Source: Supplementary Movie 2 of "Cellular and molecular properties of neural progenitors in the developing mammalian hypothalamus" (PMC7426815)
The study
The authors look for the progenitor cells of the developing mouse and human hypothalamus and study them with dye labelling, live imaging of slices, lineage tracing and single-cell RNA sequencing.

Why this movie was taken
It follows a hypothalamic radial glial (hRG) cell in a cultured slice of human fetal hypothalamus (the methods give gestational week 7 for live imaging). The paper describes hRG cells as having a body in the ventricular zone, a short apical process to the third ventricle and a long basal process towards the pia. Cells were sparsely labelled with a CMV-GFP adenovirus put on the ventricle surface about 24 h before imaging; green is GFP filling the cell. There is one narrow panel, a confocal maximum projection. The clock is h:min, 00:00 to 12:30 over 26 frames, so about 30 min per frame. No scale bar or ventricle label is seen in the frames supplied, so which end is apical is not marked.

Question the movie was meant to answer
How do the body and processes of a human hypothalamic radial glial cell behave over several hours, and does the cell give rise to other cells?

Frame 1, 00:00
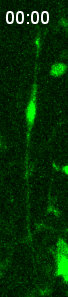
The labelled cell is most likely a human hypothalamic radial glial cell, a progenitor that spans the wall beside the third ventricle. In this cell type, a short apical process anchors the body to the ventricle while a long basal fibre reaches toward the pia. From other neuroepithelia, we know that the nucleus travels within this thin cell during the cell cycle, usually dividing near the apical surface, and that newborn neurons can climb the basal fibre. The experiment asks whether the body moves, whether the fibres persist, and whether the cell produces daughters.

At the start the cell is bipolar and undivided. Its single spindle-shaped body, slim and tapering into both processes, suggests interphase, since a mitotic cell would normally round up. Adenoviral GFP fills it and traces two thin, nearly collinear fibres. One is shorter, with a small swelling near its visible end, perhaps a varicosity or local cytoplasm; the other is longer and fades with distance. The longer one is probably basal, but either may leave the imaged volume, so polarity remains open.

Nearby, a rounded cell without visible processes, some branched fragments and a large bright cell or cluster also express GFP. Nothing yet shows that they are related to this cell.

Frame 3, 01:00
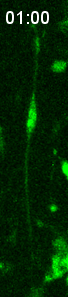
The radial glial cell stays in interphase and undivided, but its body has begun to slide slowly along its own fibre. The spindle shifts a fraction of its length toward the longer process, in the same direction at both half-hour steps. The swelling on the shorter process barely moves and the rounded neighbour shifts slightly the other way, so simple slice drift is unlikely. The cytoplasm now tapers on the trailing side while GFP is concentrated at the leading end, which suggests that the nucleus is being carried inside a fibre that stays in place. In other neuroepithelia, microtubule motors and actomyosin drive such movement; which acts here is unknown. The step is still small, and without a marked ventricle it cannot be called apical or basal.

Nearby, a faint branched fragment gives way to a compact, round one, and the large bright mass becomes more irregular. These could reflect process retraction, motile cells or damage, and nothing links them to the progenitor.

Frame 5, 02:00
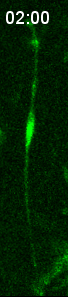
The radial glial cell keeps translocating its body toward the longer process. Over both half-hour steps the spindle advances by roughly a third of its own length, while the swelling on the shorter process stays nearly in place. The gap between them therefore widens, which strengthens the case for movement within an anchored fibre. Behind the body, GFP-filled cytoplasm is drawn into a longer, thicker tail with a slight bulge, probably cytoplasm trailing the nucleus. The body remains slim and undivided, so there is no sign of mitotic rounding.

The swelling becomes compact, then slightly irregular with a short side projection, suggesting local remodelling of cytoplasm or membrane. A clear thread now runs on beyond it, so the swelling is a varicosity along the fibre rather than its end, and this process is longer than it first looked. The longer process now ends in a small bright point. That could be a varicosity, a tip or its exit from the imaged volume; faint signal there earlier argues against calling it new growth.

The rounded neighbour extends to the edge of the view at 01:30 and leaves only a sliver there at 02:00, so it has probably moved sideways out of view. Much of the large mass fades at the same time, more likely from a change in imaged depth than from cell loss.

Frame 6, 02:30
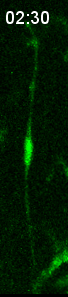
The radial glial cell's body makes its largest step so far toward the longer process, moving about half its own length in one half-hour interval after slower earlier steps. The swelling on the shorter process and the far visible end of the longer process hardly shift, so the nucleus is probably being carried through a fibre that stays in place. The uneven pace suggests bursts of motor or actomyosin force, though this movie cannot separate the two. The body is again a fairly symmetrical spindle, slightly broader but not rounded, so the cell still looks interphase.

The slight bulge behind the body stays where it was while the fibre between them thins. It is therefore more likely a local varicosity or cytoplasm left behind than a tail travelling with the nucleus, as I suggested earlier. The shorter process keeps fine side projections at its swelling, consistent with continued local remodelling.

The large neighbouring mass brightens again as an oblique band, so its earlier fading was not cell loss.

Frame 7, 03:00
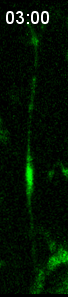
The radial glial cell is moving its body faster still toward the process ahead of it, covering most of a body length in this half hour, more than in the previous step. The varicosity far along the trailing process and a small GFP-positive fragment beside the cell barely shift, so this is movement of the body, and probably the nucleus, within a fibre that stays in place. The body remains a slim, undivided spindle, so mitosis has not visibly begun.

The trailing fibre lengthens and stays continuous but uneven, with GFP in an elongated, beaded stretch where the single bulge was. Cytoplasm is probably redistributing there as the body departs.

The trailing process, which I had called the shorter one, now exceeds the visible process ahead, and it runs on past its varicosity toward the edge of the view. My early guess that the longer one was basal was therefore weak, because relative length depends on where the body sits and on how much of each fibre is in view. A run toward the ventricle before division is possible, but unproven here.

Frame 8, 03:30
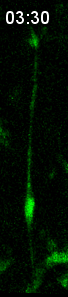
The radial glial cell keeps carrying its body along the fibre at about the fast pace of the last half hour, advancing close to a full body length again. The far swelling on the trailing process stays in place and is now brighter and more compact, so the fibre appears anchored while the body, and probably the nucleus, moves through it. The run that began slowly is now sustained.

The body has become shorter and broader, though it still tapers into both processes. This could be early rounding toward mitosis, or the soma bunching up as it is pushed or pulled; it is not yet a round cell. Behind it the fibre stays continuous, and the beaded stretch has become smoother and thinner, which supports GFP-filled cytoplasm redistributing after the body passed.

The visible process ahead is now short and reaches toward the large labelled mass. If that region borders the ventricle, this would be an apically directed run before division, but nothing here marks the ventricle.

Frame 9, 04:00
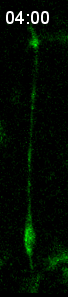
The radial glial cell keeps running its body along the fibre, covering about another body length this half hour, so the fast phase has now lasted three intervals without slowing. The visible end of the process ahead stays almost where it was while the body closes on it, leaving only a short stub. The far swelling on the trailing process also holds its place. With both landmarks fixed, the nucleus is probably still moving through an anchored cell rather than the whole cell migrating.

The body is again an elongated spindle, tapering broadly into the trailing fibre, so the shortening at 03:30 was more likely transient deformation during transport than early mitotic rounding. Its GFP is dimmer, but the neighbouring mass dims too, so imaging depth may contribute. The trailing fibre remains continuous, with small thickenings that probably hold residual cytoplasm. If the nearby end is the apical endfoot, the body is nearing the ventricle, but its identity remains unmarked.

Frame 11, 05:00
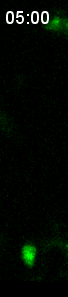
The radial glial cell is slowing as it nears the end of its run and compacting its body, probably rounding up for mitosis. Allowing for a shift of the whole field at 05:00, the body moves only about half as far in each half hour as it did up to 04:00. By 05:00 the spindle has become a short, broad ovoid with brighter GFP, still slightly tapered at its leading end. This is stronger rounding than the passing shortening at 03:30, but no division is visible. A run that slows close to the end of the cell and is followed by rounding fits apical nuclear migration before division, so the leading end is probably ventricular, though unmarked.

The trailing, presumably basal, fibre is lost from view as the body rounds. At 04:30 the varicosity and the thread beyond it are gone, and the fibre ends nearer the body in a long swollen tip. At 05:00 the whole fibre is undetectable, and although this frame is dimmer, neighbouring cells still show at about half their brightness, so dimming alone does not explain it. Retraction fits: human forebrain neuroepithelial cells withdraw the basal process as they round up, whereas radial glia there keep it, sometimes thinned almost to invisibility (PMC5290330). The shortened, swollen tip favours retraction, but extreme thinning remains possible.

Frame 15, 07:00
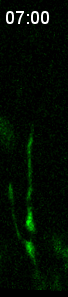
The radial glial cell has divided, so the rounding at 05:00 was mitotic. By 05:30 two tapered GFP-positive bodies sit side by side in its place, so the division plane probably ran roughly along the fibre axis; they are clearly separate by 06:30. Division at the end of the fast run strongly supports apical nuclear migration, with the leading end probably ventricular.

The daughters differ. One carries a straight process along the mother's fibre line. At 05:30 only a short stretch near the body is visible, and beyond it the mother's fibre is still undetectable although neighbouring cells are bright again. The process then roughly doubles by 06:00 and lengthens more slowly afterwards. It could be regrowing after retraction, or GFP could be refilling a greatly thinned inherited fibre; both would advance outward from the body. The other daughter extends a thinner, curved process, short at 05:30 and longer each half hour to 06:30. Its reach then holds while the tip swells by 07:00. That looks like new outgrowth that has paused.

By 06:30 the straight-fibred daughter has moved basally, while its sister appears to have shifted beneath it, with a short process toward the presumed ventricle. Human neuroepithelial daughters both regrow a basal process, whereas radial glial daughters share the fibre unequally (PMC5290330); this movie does not yet decide between them.

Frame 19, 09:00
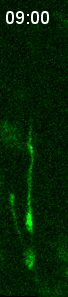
The two daughters have settled into a slower phase, and the clearest change is in the sister without the straight fibre. The fibre-bearing daughter stays compact and bright, with its body almost in place, so its earlier basal movement has paused. Its fibre remains continuous; the visible end falls back at 07:30 and recovers by 09:00 without net growth, still more than two mother-cell body lengths short of where the mother's varicosity lay. A fibre inherited whole would be expected to refill along its length, so a regrowing process fits at least as well as inheritance.

From 08:00 the other daughter is broader and much dimmer than its sister, and by 09:00 it sits slightly farther away, toward the presumed ventricle. Spreading, sinking deeper in the slice or losing cytoplasm could each explain this; death is not indicated, since the body persists. Its curved process still gains no length: the swollen tip holds until 08:30, then drops back slightly while the shaft stays faint. Outgrowth has probably stalled.

A thin GFP thread bridges the bodies at 08:30. It may be the upper daughter's apical process passing its sister, or residual contact, so whether both daughters keep ventricular attachment remains open.

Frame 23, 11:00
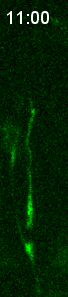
The daughter without the straight fibre has resumed building its basal process, so my reading of stalled outgrowth was wrong: it was only a pause. The swollen tip stays put until 09:30, then advances at every step to 11:00, by about two body lengths in total, while drawing out into a slim spindle. The faint shaft still points back to this daughter. A growth-cone-like tip is likely, though cytoplasm moving through an existing thin fibre could look similar.

The same daughter brightens and shows a thin process toward the presumed ventricle, clearest at 10:00 and 10:30. Its earlier dimness was therefore probably depth or shape rather than decline. Its body shifts slightly basally by 10:30, with little net gain afterwards.

The fibre-bearing sister elongates into a spindle, and its visible fibre lengthens modestly, by refilling or growth. The curved-process daughter is thus becoming bipolar like the mother, consistent with radial glial renewal, but newborn neurons can also be bipolar, so fate remains unknown.

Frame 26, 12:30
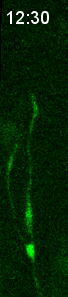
The two daughters have largely settled by the end of the movie, and neither divides again. The curved process holds its reach: its swollen end stops advancing and slips back slightly, while a fine tip still projects ahead. Its shaft traces more clearly back toward the daughter nearer the presumed ventricle, strengthening the link between them. Growth has probably paused again, with cytoplasm redistributing along the process.

That daughter's body draws into a brighter, blunter wedge but keeps a thin process toward the presumed ventricle. Rounding for another mitosis seems unlikely so soon after division, so this is probably cytoplasm gathering around the nucleus. The fibre-bearing sister dims and settles slightly toward it, tapering at its near end; its long fibre persists with little net change.

The progenitor thus ran its body along the fibre, divided and left two daughters with long processes. Both could be radial glia, but shape alone cannot exclude a newborn neuron.

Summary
The labelled cell behaves like a radial glial progenitor, moving its body inside a long, thin cell before dividing. At 00:00 it is an undivided spindle with a process at each end. The body, and probably the nucleus, slides slowly along the fibre until about 02:00, then speeds up, covering roughly a body length per half hour by 03:30–04:00. The trailing fibre stays continuous, so the body appears to move through the cell rather than the whole cell migrating. At 04:30 the body slows and the far end of the trailing fibre is lost, leaving a swollen tip nearer the body. By 05:00 the body has rounded and the fibre is undetectable, and by 05:30 two daughters are present. One carries a straight process along the mother's fibre line; the other extends a separate curved process that lengthens to 06:30, pauses, then advances again from 09:30 to 11:00. By 12:30 neither daughter has divided again. Division at the end of the run fits apical nuclear migration, although the ventricle is unmarked and the motors driving it were not tested.

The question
The movie answers this partly. It shows clearly that the body travels along a fibre that persists through the run (00:00, 02:30, 04:00), rounds at 05:00 and gives rise to two cells (05:30 onward; separate by 06:30). The daughters then move apart along the mother's axis, and both have long processes at 12:30. The mother's fibre does not stay visible through division: it shortens at 04:30 and disappears at 05:00, while neighbouring cells remain visible. Its outer part is still missing at 05:30, and the straight process never regains the mother's full reach. This favours retraction and regrowth, but extreme thinning with partial refilling is not excluded. Daughter fates are not shown. Both could be radial glia, or one could be a newborn neuron. This is one cell, with no fate marker and no ventricle label.

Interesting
First, the body accelerates before division, with its fastest movement within about two hours of rounding. In mouse forebrain the start of such a run is taken as a sign of G2 entry (PMC11659106). I am confident of the acceleration, less so of the cause. A cell-cycle reporter with a nuclear label, plus dynein or myosin inhibition, would test it.

Second, the mother's fibre vanishes as the cell rounds, and both daughters then show lengthening processes. Human forebrain neuroepithelial cells retract and regrow the basal process at division, while radial glia retain it (PMC5290330), so this early hypothalamic cell may divide more like the former. I am confident that the GFP signal is lost, and moderately sure of retraction, because a very thin fibre could escape a cytoplasmic label. A membrane label imaged through mitosis at shorter intervals would distinguish these, and SOX2, HES1 and neuronal markers on the same daughters afterwards would show their fates.

Third, the curved process advances in bursts behind a swollen tip, on a path beside its sister's fibre. The swelling could be a growth cone or moving cytoplasm; I favour a growth cone only weakly. Imaging actin and microtubule plus ends would help decide.

